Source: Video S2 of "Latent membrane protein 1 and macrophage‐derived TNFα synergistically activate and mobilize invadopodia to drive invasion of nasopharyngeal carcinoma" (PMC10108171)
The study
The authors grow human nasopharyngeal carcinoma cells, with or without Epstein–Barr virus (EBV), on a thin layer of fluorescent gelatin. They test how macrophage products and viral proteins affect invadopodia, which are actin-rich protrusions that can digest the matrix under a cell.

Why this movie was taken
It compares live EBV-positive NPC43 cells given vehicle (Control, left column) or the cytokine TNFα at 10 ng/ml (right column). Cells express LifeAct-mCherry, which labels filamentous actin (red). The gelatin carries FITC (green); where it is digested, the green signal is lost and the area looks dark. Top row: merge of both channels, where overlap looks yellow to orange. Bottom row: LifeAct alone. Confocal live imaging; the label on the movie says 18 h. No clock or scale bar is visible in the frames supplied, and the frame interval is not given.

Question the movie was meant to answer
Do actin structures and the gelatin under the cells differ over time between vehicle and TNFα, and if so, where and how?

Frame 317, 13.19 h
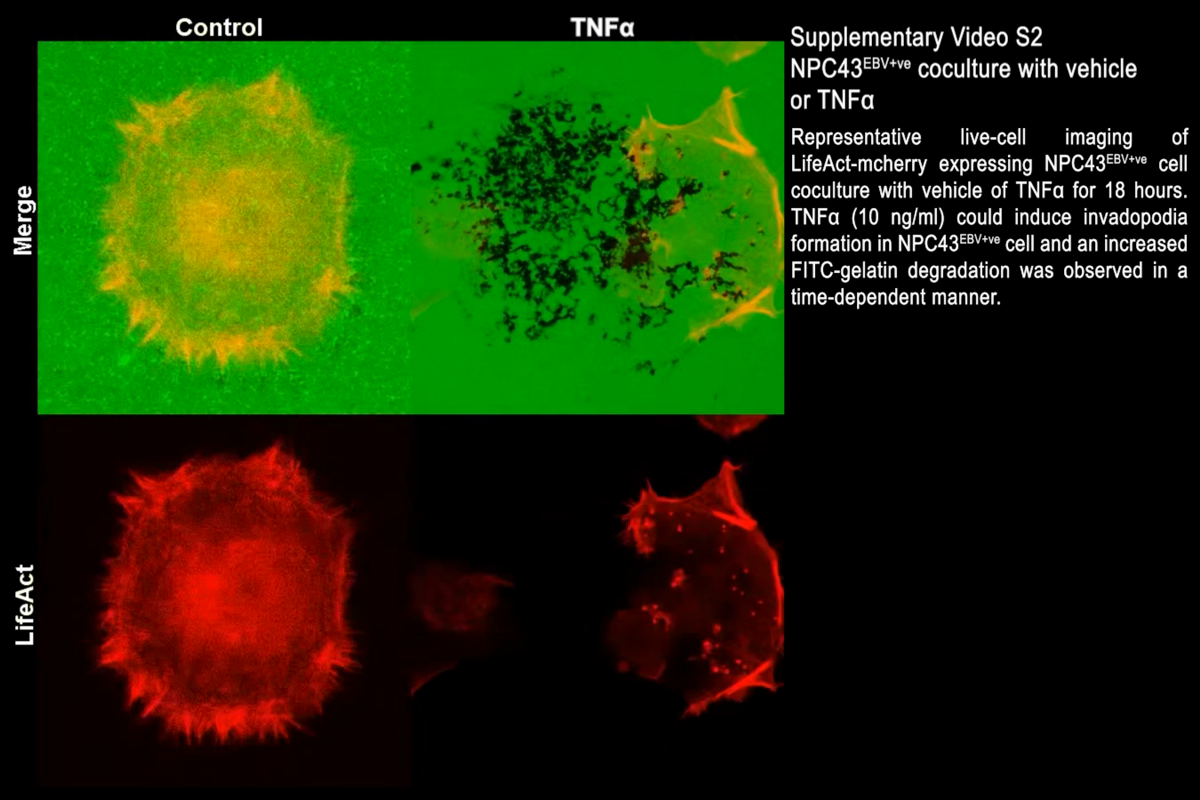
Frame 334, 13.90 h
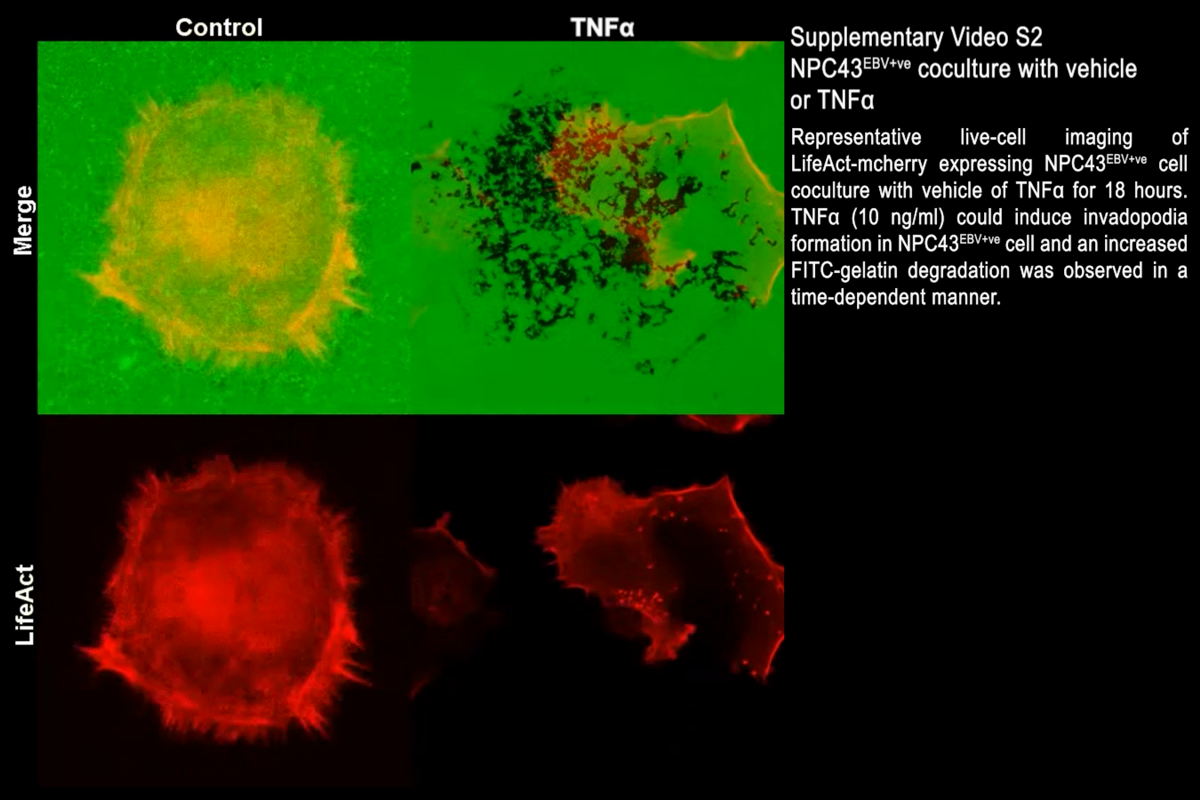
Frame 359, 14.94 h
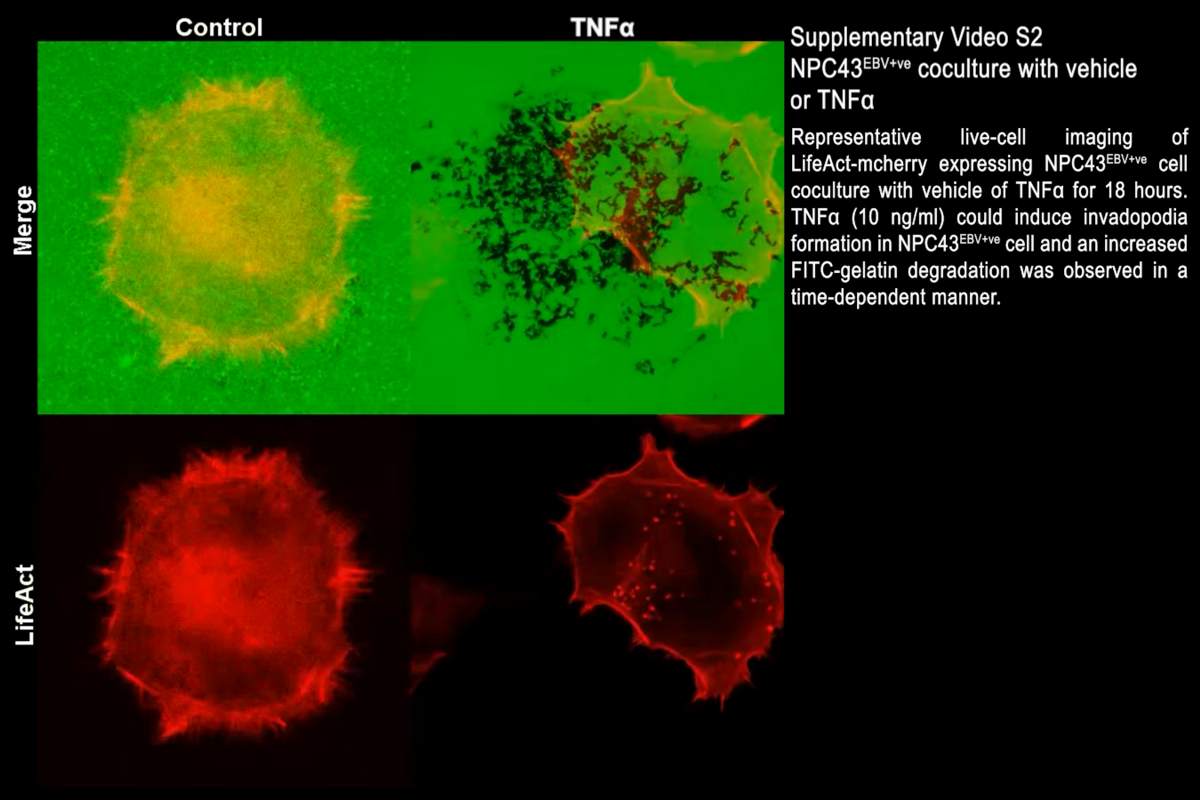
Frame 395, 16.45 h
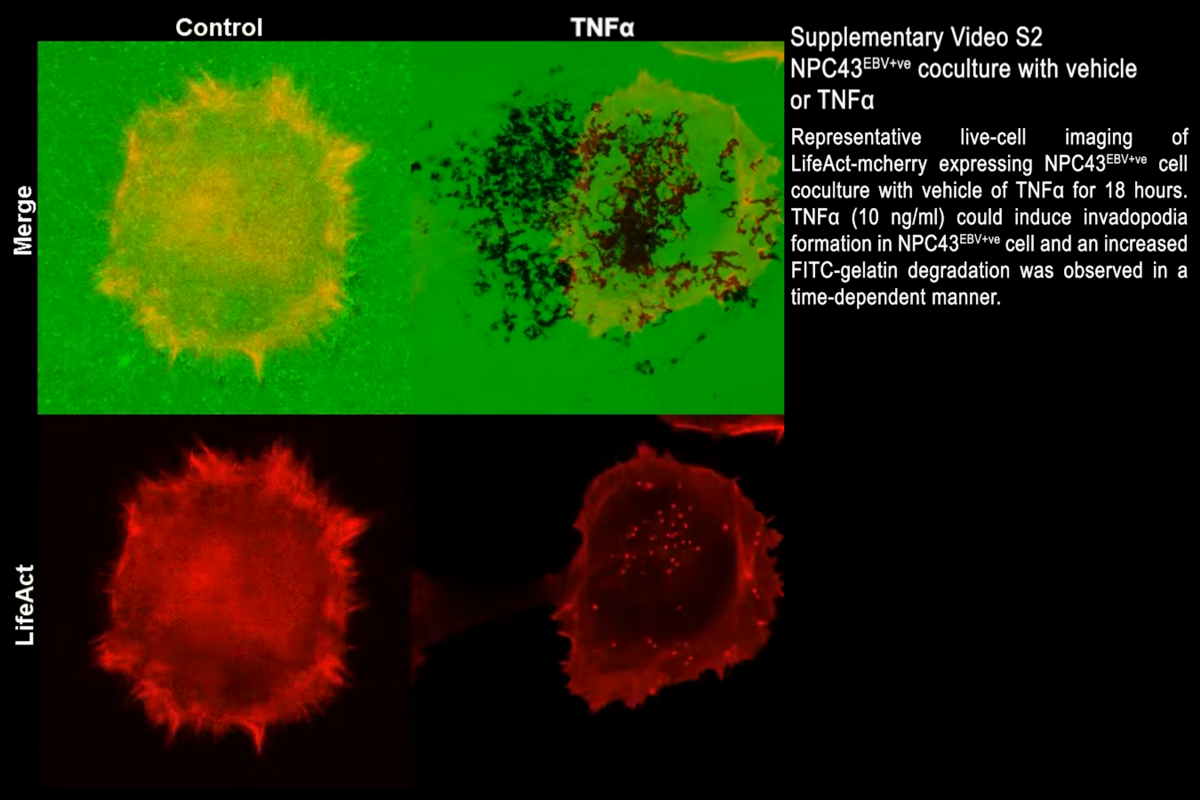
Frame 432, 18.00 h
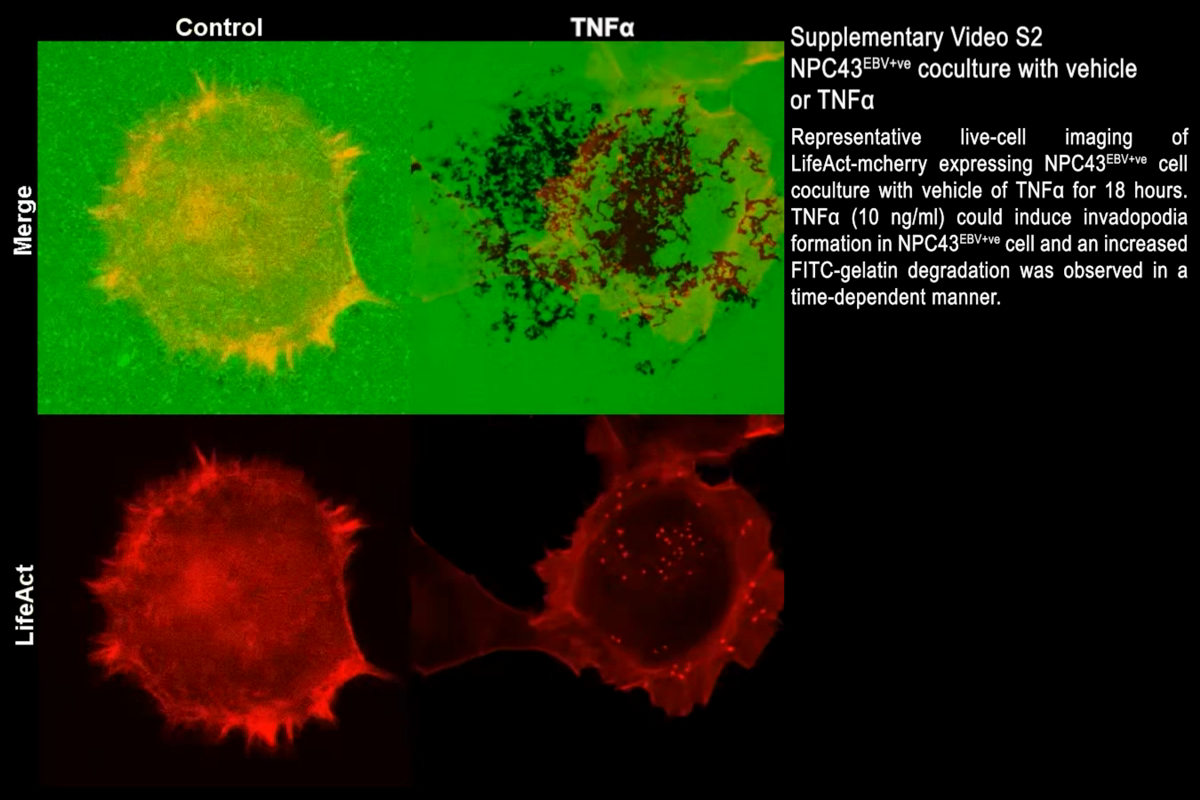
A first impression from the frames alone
Switch from drifting cores that cut tracks to a persistent core cluster that clears a patch. Seen: from about 4 to 13 h, isolated LifeAct puncta sit at or beside winding tracks. From about 15 h, puncta gather in a lasting group, first lower-central and then upper-central. The gelatin there becomes almost continuously dark by 18 h, while the cell outline settles into a rounded, lamella-fringed shape. Established: invadopodia can be mobile or stable, and longer-lived ones usually digest more. Inference: the pattern of digestion may be set by how fast cores move over the matrix, and thus by edge and cortex dynamics, rather than only by protease output per core. The later clearing could also be simple accumulation after many visits.

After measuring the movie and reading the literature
Crowded, still-moving invadopodia clear a gelatin patch
In the one TNFα-treated cancer cell filmed here, the tiny matrix-digesting feet kept moving late in the movie but crowded into one zone, where the gelatin, already partly digested, became almost completely cleared.

One cell, so first the limits. No test here can show cause: nothing was confined or inhibited, and no nucleus was labelled. The strongest check I could run, a model linking gelatin loss to core time, came out partly against my reading.

The first reader saw invadopodia in the TNFα cell pass from cutting tracks to clearing a patch, and proposed that slower, longer-lived cores were the reason. Cores within the patch do not measurably slow: 3.57 px in 32 min at 8-15 h and 3.42 px after 15 h, with an interval that includes zero. Individual tracks still last about 1 h. A modest speed effect is not excluded: late patch cores are slower than late cores elsewhere, and the earliest tracks are slightly faster. But there is no switch to stationary cores, which the tracker would have seen.

What changes is arrangement. After 15 h, 9 of 12 sampled frames hold a denser group than random points within the same core territory; none of 44 do at 4-15 h. The earlier lower-central gathering does not pass this test.

The patch itself has two histories. Its lower half was 85% dark by 14.8 h and is largely accumulation. Its upper half went from 40% to 90% under the late group. Even the contrast with tracks is one of degree, since the densest early area was already 79% dark at 8 h.

Does crowding clear the gel? In the model, the real late paths clear up to 43% of a patch-sized window; scattering the same paths gives 27%, and freezing the cores gives 34%. So both crowding and continued motion help. Yet the model predicts 61% loss of intact gelatin in the upper patch where 77% was lost, and too much loss outside. Missed cores, spread from hole edges or stronger cores may fill the gap.

Other movies do not repeat the sequence (0 of 3). In Video S1, 1 of 2 responding cells made a compact patch, but early, while its cores moved most. That speaks against slowness as a requirement without proving crowding.

The paper shows the patch (Fig 2B, Video S3) and mobile cores (Fig 2C), and Fig 1C shows the M1 patch; in what I read it does not discuss the late group. Lower invadosome motility has been tied to lower degradation in NIH-Src cells. What remains is a small addition: late grouping, without a speed switch, in one cell.

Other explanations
1) Slower cores make the patch (first reader): about 10%. For: late patch cores slower than late outside cores (3.42 v 4.52 px, CI -1.79 to -0.38); slight slowing from 4-15 h to 15-18 h (CI -1.43 to -0.10). Against: no change within the patch from 8-15 to 15-18 h; frozen cores would clear less in the model; in S1 M1 the patch formed at 0-5 h when cores moved most (3.6 px v 1.6-1.8 later). The causal test (confinement, edge inhibition) cannot be run here.
2) Accumulation after many visits alone: about 12%. For: lower half 62% dark by 13.2 h; dense digestion of 0.79 already at 8 h. Against: upper half goes 40% to 90% under the group.
3) Stronger digestion per core in the patch: about 10%, raised after the dose model under-predicted the patch (0.61 v 0.77). Against: outside, late loss is below prediction, and new dark area per core-hour falls 53 to 23 px, though overlap and used-up gel also lower it.
4) Artefact: about 3%. Drift ≤0.6 px; FITC-only panel in Fig 2B shows the patch.
5) Nucleus or cell body gathers the cores: untested, compatible with the favoured view.

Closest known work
Nearest: PMC10108171 (source, passages and figures opened): same cell and patch, mobile invadopodia linked to extended tracks. Left as new: the late grouping beyond chance and the absence of a speed switch, in 1 cell. PMC5773524 (passages opened): liprin-α1 loss lowers invadosome motility with unchanged persistence, and degradation falls; same direction as my frozen-core model, but a perturbation in NIH-Src rosettes measuring total loss, not crowding. PMC4103095 (passages opened): tracking method for LifeAct puncta and degradation; no crowding result seen. PMC4377574 (passages opened): invadopodia, single or clustered, contact the nucleus; possible cause of grouping. PMC10006204 (passages opened): invadopodia and focal adhesion turnover; no equivalent seen. PMC4430312 (abstract opening only): invadopodia stability and efficient degradation.

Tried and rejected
Speed switch at 15 h: absent at three detection thresholds and by bootstrap for 8-15 v 15-18 h; a small slowing against 4-15 h remains. My first claims that grouping began at 13-15 h and that core time alone explains the loss were withdrawn after the hull null and the out-of-sample model. Outline mobility: masks merged neighbours, not used. Micrometre speeds not given. Cores before 4 h are dim and mix with filaments. Late lifetimes are cut by the movie end. Local darkness in S8a in a 15-px window reaches 1.00 in both TNFα and LMP1+TNFα panels, and the crop includes some black border and broad dimming, so it was not used as a repeat. Bootstraps treat tracks as independent although they share one cell.

